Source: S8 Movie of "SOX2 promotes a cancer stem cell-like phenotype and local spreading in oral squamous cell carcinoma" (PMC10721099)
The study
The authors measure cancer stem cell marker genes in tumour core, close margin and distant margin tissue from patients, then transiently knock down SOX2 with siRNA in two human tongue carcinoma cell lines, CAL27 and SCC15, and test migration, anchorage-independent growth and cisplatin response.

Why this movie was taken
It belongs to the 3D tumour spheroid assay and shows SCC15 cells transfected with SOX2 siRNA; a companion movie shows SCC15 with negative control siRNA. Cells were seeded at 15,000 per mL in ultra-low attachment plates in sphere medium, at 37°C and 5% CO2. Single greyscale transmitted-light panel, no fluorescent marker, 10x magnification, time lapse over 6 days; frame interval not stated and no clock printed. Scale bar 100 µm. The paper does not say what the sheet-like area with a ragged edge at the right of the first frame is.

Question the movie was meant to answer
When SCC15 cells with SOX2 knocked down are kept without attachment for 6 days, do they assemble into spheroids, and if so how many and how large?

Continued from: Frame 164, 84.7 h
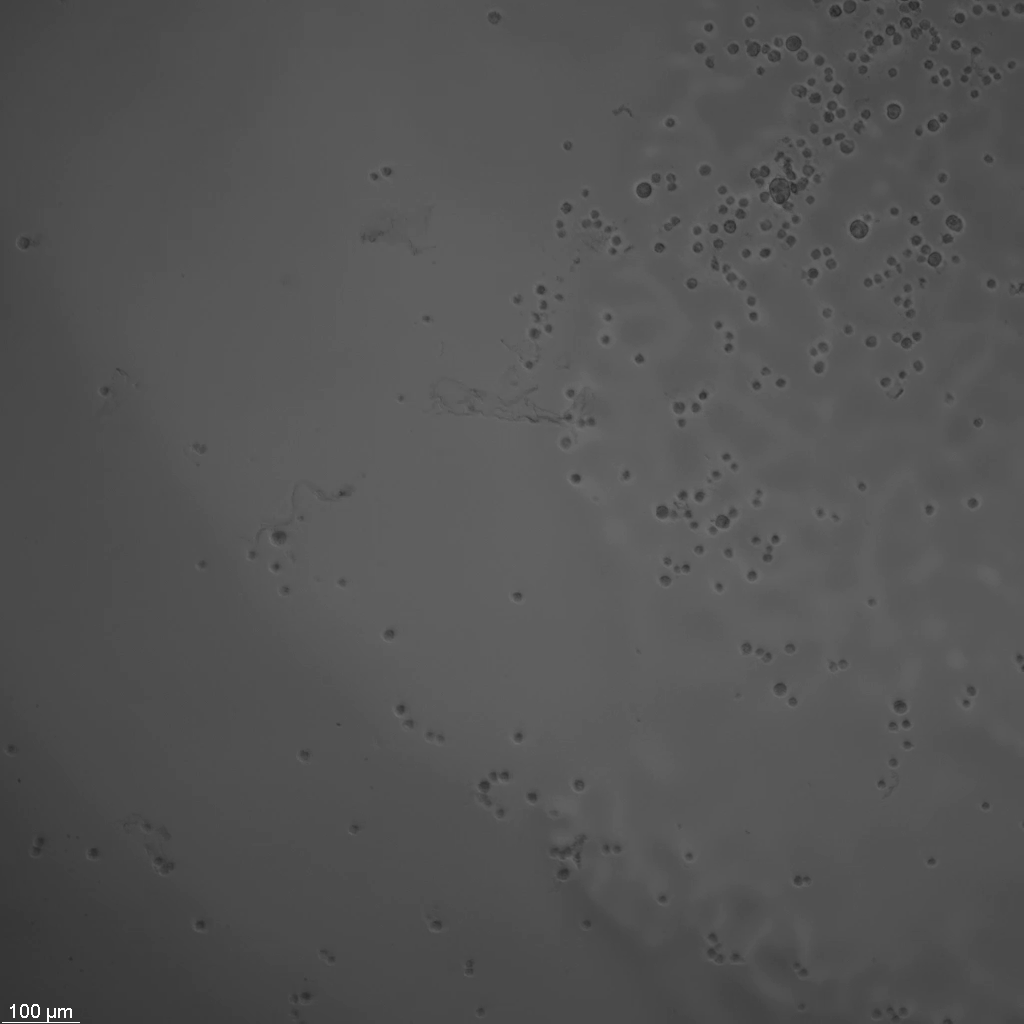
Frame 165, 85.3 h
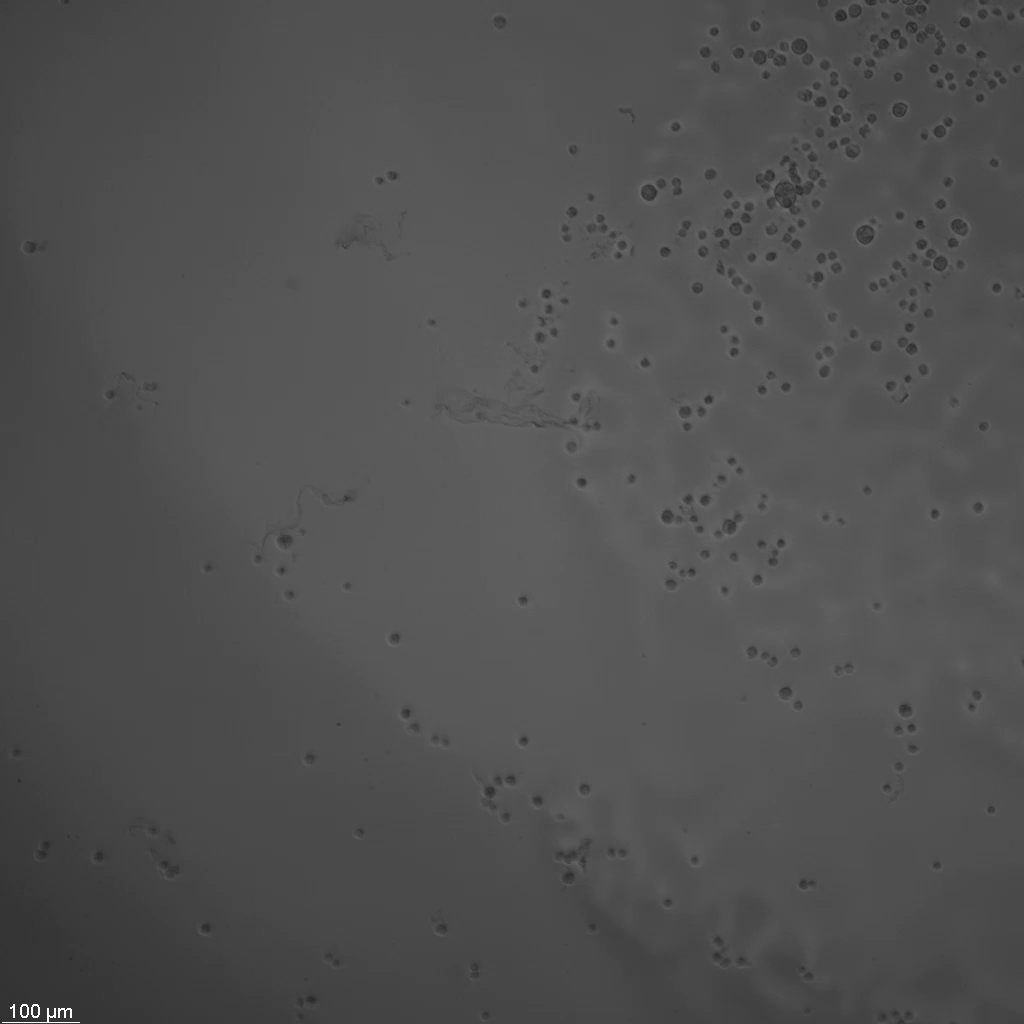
The SCC15 cells are holding the slow phase described at 84.7 h: over this half hour no cluster clearly recruits a neighbour, divides or grows. Cells and sheet pattern all shift together by about 9 µm, so that is field displacement, not migration. The smooth 23–26 µm bodies beside the densest region stay round, and the largest knot keeps its width of about 31 µm while several internal cell boundaries show within its rounder outline, which favours joined cells over one swollen cell there.

The main change is on open ground. A pair of small bodies disappears from its place, and a similar pair appears about 110 µm away, beside a lone cell and its fine strand. The pair had already moved a similar distance in the half hour before. If it is the same pair, 3–4 µm per minute suggests fluid carried it, with its contact surviving the trip. The strand may have snagged it, but that would be entanglement, not adhesion-driven assembly. A nearby free tangle also moves about 40 µm, which supports local flow.

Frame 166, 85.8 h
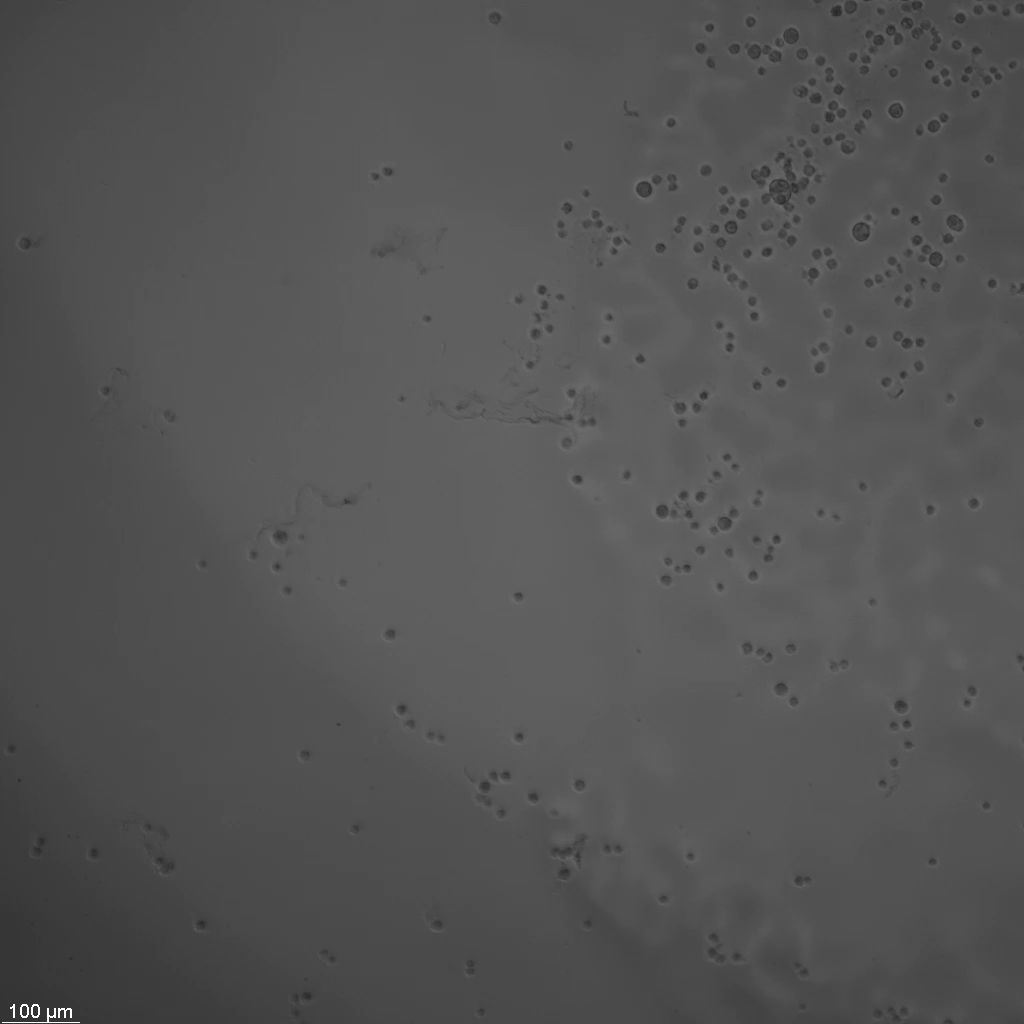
The SCC15 cells still show no lasting assembly: this half hour brings more passive transport than adhesion. The pair that had probably arrived beside the lone cell and its strand has moved on about 50 µm after allowing for the whole-field shift, while the lone cell keeps its place. The snag I suggested at 85.3 h therefore did not hold, and no adhesion formed there. The nearby free tangle travels about 55 µm in broadly the same direction, toward the sheet, which favours fluid flow over crawling.

On the sheet, one cell that had moved off two neighbours at 85.3 h comes back about 30 µm and sits beside them again, where a similar cell lay at 84.7 h, leaving three in a short row with separate outlines. That fits a cell rocked to and fro by flow with at most a weak contact, though an identity swap between similar cells is possible. The smooth 23–26 µm bodies stay round, and the largest knot still shows internal boundaries without gaining width. I see no clear division or growth.

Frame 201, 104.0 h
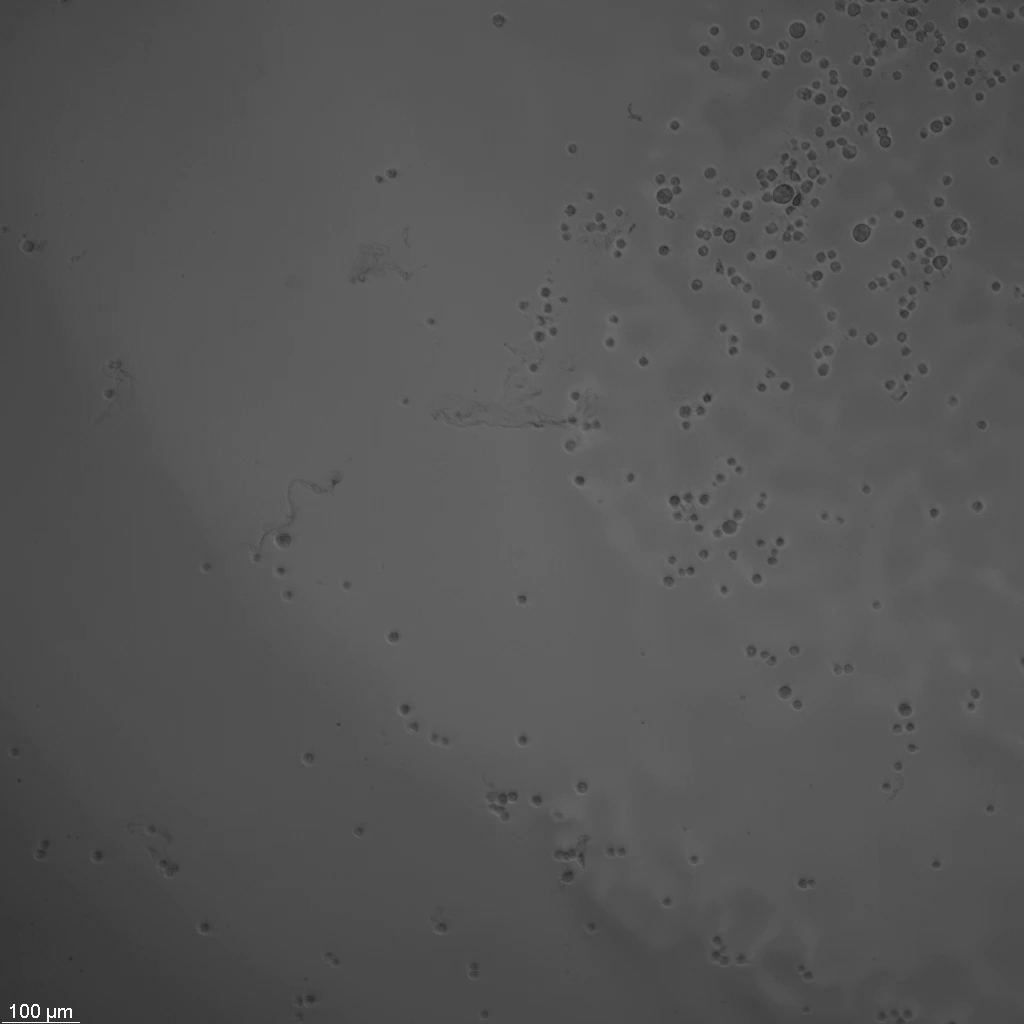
The SCC15 cells now form a few longer-lasting contacts, by bringing small rounded bodies into existing groups rather than by visible growth. Beside the densest region, a smooth body about 21 µm wide moves roughly 20 µm between 88.9 and 92.0 h and stays among small cells to 104 h. In the mid-field, another shifts about 20 µm between 94.6 and 97.7 h and rejoins neighbours, probably the body I saw edging away after 79 h. Staying for 6–12 h suggests cadherin adhesion, although resting in a shared hollow would look alike; crawling or flow could have brought them together.

The largest knot meanwhile narrows again, from about 30 to 26 µm, mostly between 94 and 102 h. A dark piece overlaps it at 97 h and then lies against its side as a crescent. It may be another piece shed by the knot or a neighbour pressed onto it. Stability is uneven elsewhere: one smooth body near the densest region leaves its place, and a lobed body lies about 40 µm away. If they are the same, I overstated its lasting cohesion at 84.7 h.

Most cells remain separate singles, with no clear division.

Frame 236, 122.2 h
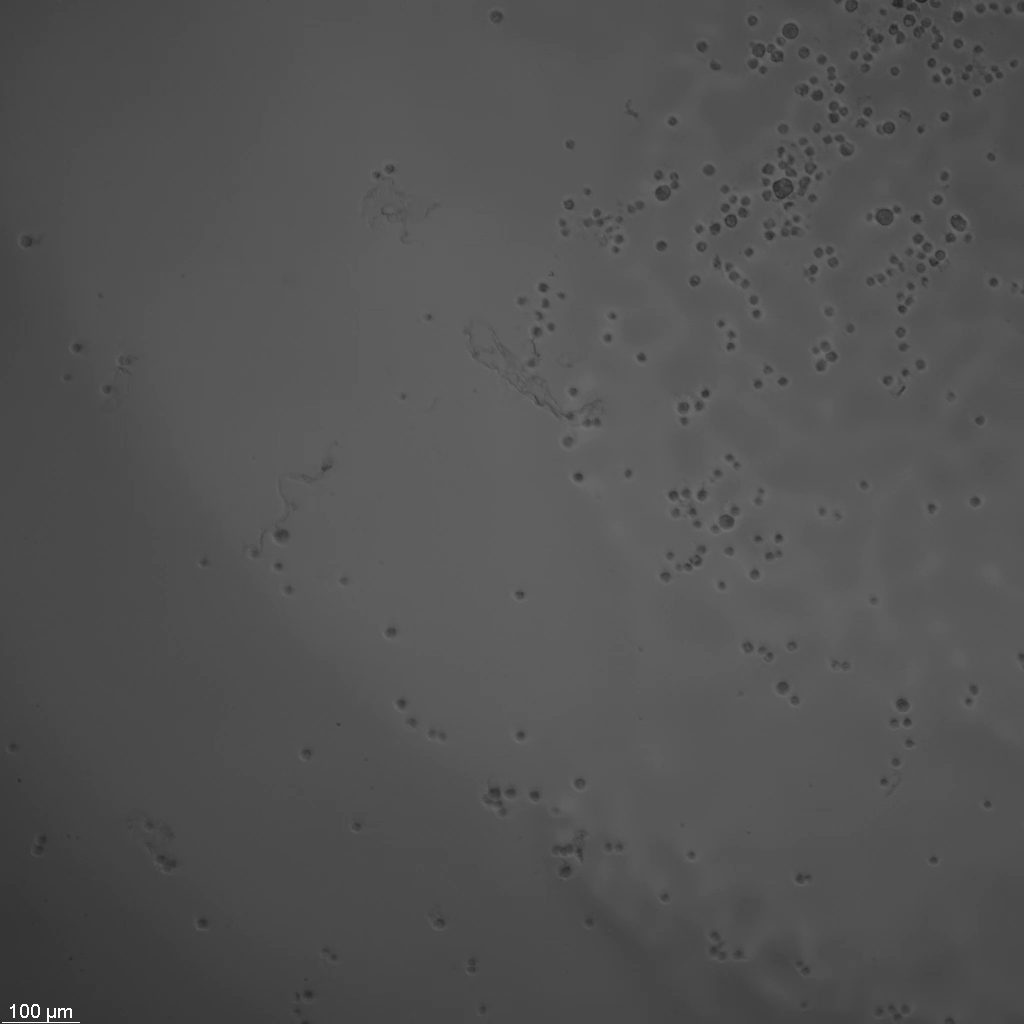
The SCC15 cells now settle mainly into rearrangement within existing groups, and by day five there is still no growing spheroid. The largest knot holds a compact, slightly angular body about 26 µm across, hardly changed since 104 h, and the dark crescent that lay at its side until about 120 h is gone. Beside the densest region, a smooth 22 µm body jumps about 30 µm between 117.5 and 119.0 h but stays intact, so cohesion within it exceeds its grip on the substrate. A similar, smaller body nearby comes apart instead: from 112.8 h it shows a round cell against a dark crescent, and by 122.2 h the two lie side by side and the crescent has shrunk. Weak junctions, death of one partner, or release from a cell-in-cell pair could explain this.

The mid-field body has kept its place among neighbours since about 97.7 h, which favours weak cadherin adhesion, though a hollow could also hold it.

Fluid still moves loose material: the tethered strand swings about 45° after 119.0 h while its base cells stay put. A cell appearing alone on open ground probably drifted in. No division is visible; linking this to SOX2 needs the control.

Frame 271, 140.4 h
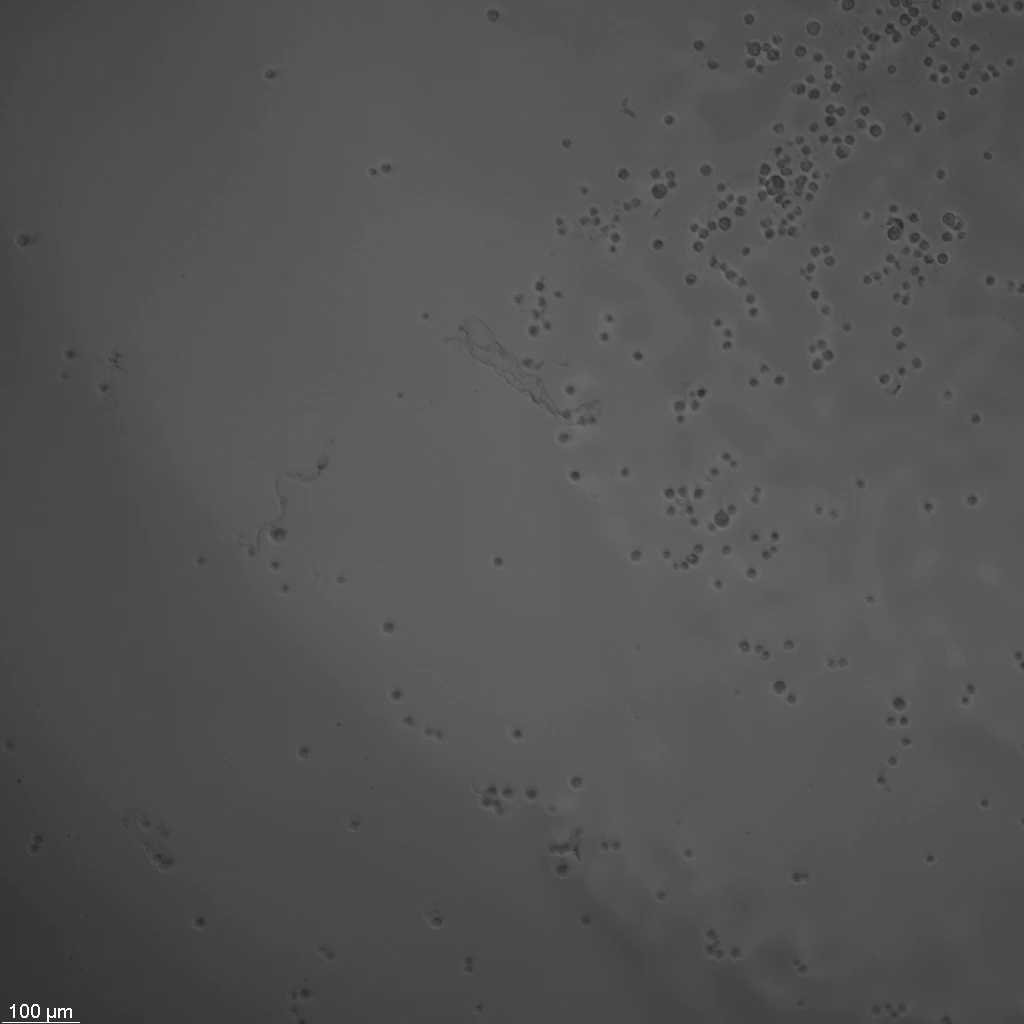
The SCC15 cells end day six losing cohesion in some of their best-rounded bodies rather than growing spheroids. Beside the densest region, a smooth body, probably the one that jumped before 119 h, shifts about 20 µm toward small cells by 128.4 h and stays round to 134.1 h. It then turns dark and irregular, and by 137.8 h it is a smaller round cell with a dark crescent beside it. Its neighbour, already irregular at 122.2 h, opens into paler, roughly cell-sized lobes by 140.4 h. Splitting into a round part and a crescent is hard to explain by tumbling. Weakening cadherin contacts, late cell death or release from a cell-in-cell pair could explain both, but none is labelled. The largest knot stays compact at about 25 µm, with a dark bulge again visible.

A mid-field cell moves about 30–40 µm within one half hour near 130 h and then stops, which suggests flow; an open-ground cell covers about 45 µm in steps between 123 and 127.4 h, slow enough for crawling or intermittent flow. A free tangle vanishes while the pair beside it stays. Most cells remain single, with no visible division; SOX2's role needs the control.

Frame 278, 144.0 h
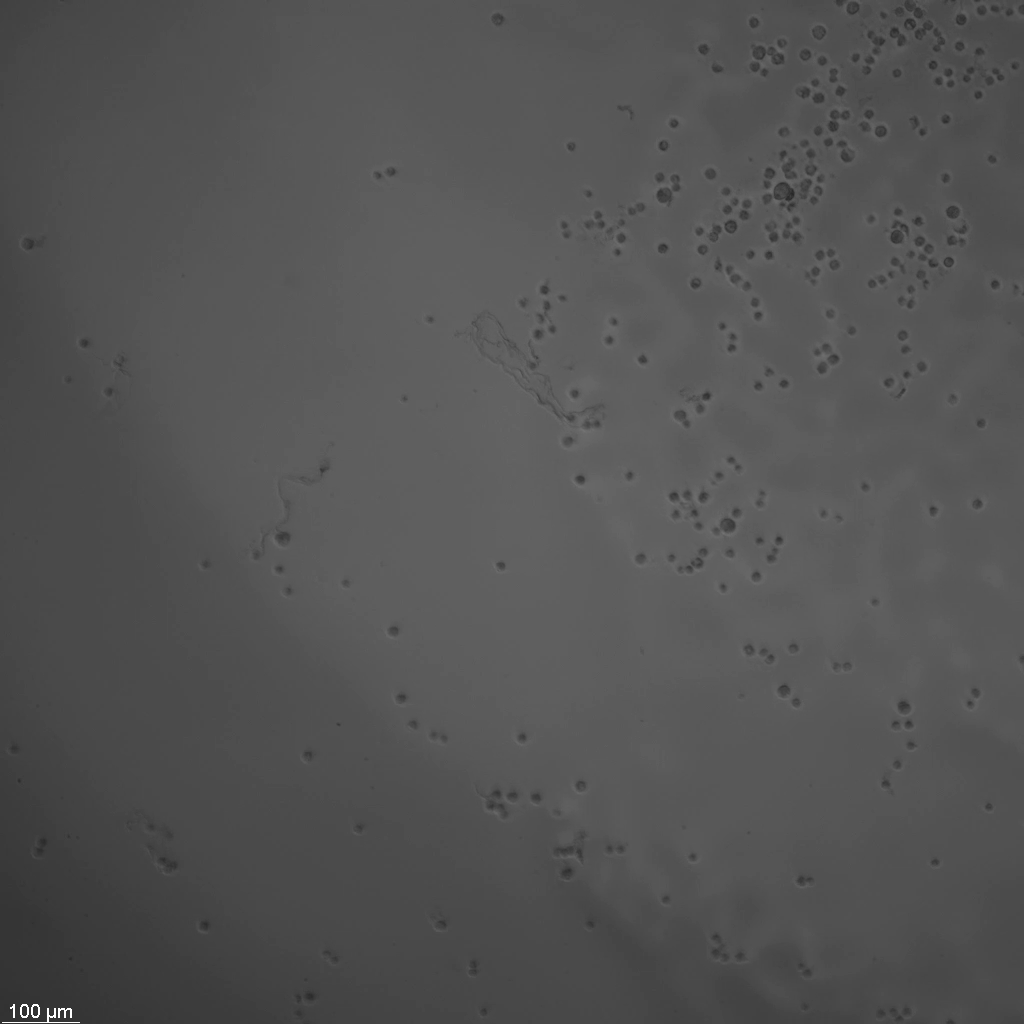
The SCC15 cells reach the end of day six as small bodies among separate cells, without forming a large spheroid, and two of the best-rounded bodies have come apart. Near the densest region, the neighbour that showed pale lobes at 140.4 h splits: by 143.0 h one rounded part, about 16–18 µm wide, has moved off, and it now lies roughly 20 µm from a ragged remnant. The dark irregular body beside it is reduced to a round cell about 17 µm wide, with shrunken crescent fragments next to it, down from 21–22 µm before 135 h. Lasting loss of cohesion therefore fits both better than tumbling, with weak junctions or death of one partner as the likely causes. The largest knot still bulges on one side and stays near 24–25 µm, while the mid-field body keeps its round form and place.

In the last half hour a single cell leaves its site, and one appears about 60 µm away beside a small cluster. If it is the same cell, flow is likelier than crawling, and adhesion is unproven. No division is visible. The movie shows limited assembly and negligible growth, but attributing either to SOX2 loss requires the control.

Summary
Without anchorage, SCC15 cells can build a spheroid only by gripping each other, probably through cadherin junctions tightened by cortical actomyosin. At 0 h they were round singles and loose groups, unevenly crowded on the ragged sheet. In the first day singles narrowed by about a sixth, from about 13 to 11 µm, then stayed constant. At about 17–18 h two small aggregates in the densest region fused into a knot, which peaked near 43 µm at 24–28 h. It then shrank: 38 µm at 45–58 h, 34 µm after a piece broke off at 58–60 h, 31 µm at 74 h, 26 µm from 102 h and 24 µm at the end. A few smooth bodies about 17–24 µm wide lasted for days from about 60–74 h, but three of them split into a round part and a dark fragment after 112 h. No division was confirmed, the number of separate bodies stayed roughly constant after the first day, and fluid caused much of the movement. Viability was not measured. Day six ended with mostly separate cells.

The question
SOX2-siRNA SCC15 cells assemble poorly here: one knot reaches about 43 µm, a cluster cut by the field's edge shows roughly 30–35 µm, one oval reaches about 35 µm before opening, and a handful of bodies measure 17–24 µm. If a spheroid must exceed 50 µm, no clear spheroid qualifies. The 28.6 and 37.9 h frames show the knot near its largest; 85.3 h shows smooth small bodies; 144.0 h the final state. In the control siRNA movie, about five bodies exceed 50 µm by 12–18 h, the largest 90–100 µm, and two merge by about 93–104 h into a loose mass of about 130 µm. The difference is in the direction expected if SOX2 supports assembly, and SOX2 siRNA impaired tumourspheres in other head and neck lines (PMC6689034). But the control cells already lay in packed rafts at 0 h and lack the ragged sheet, so starting crowding and surface could explain part of it, although the knockdown field does not hold fewer cells. One field each cannot prove cause; replicates, matched starting density and SOX2 measured over six days are needed.

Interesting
1. The largest knot loses about 40% of its width while separate bodies within about 60 µm rise from 7 to about 15. One piece is seen leaving at 58–60 h, so shedding is part of the cause; compaction and death may add to it, and some neighbours may simply have drifted in. Nuclear labelling, a caspase reporter and z-stacks would separate these.

2. Most single cells narrow early, then keep their outline and place for days without clear division. They could be quiescent, slowly dying or already dead; the narrowing could be lost volume or rounding up. Persistence is clear; their state is unknown. EdU, Ki-67 and live/dead dyes, followed by replating, would test it.

3. Several smooth bodies end as a round cell beside a dark crescent. Two weakly joined cells, one of them dying, would do this. So might release from a cell-in-cell pair, a process known in matrix-detached epithelial cancer cells (PMC5505699). I favour weak junctions with partner death, with low confidence. Two-colour cell mixing with membrane and E-cadherin labels and a death dye, imaged confocally, would distinguish them.

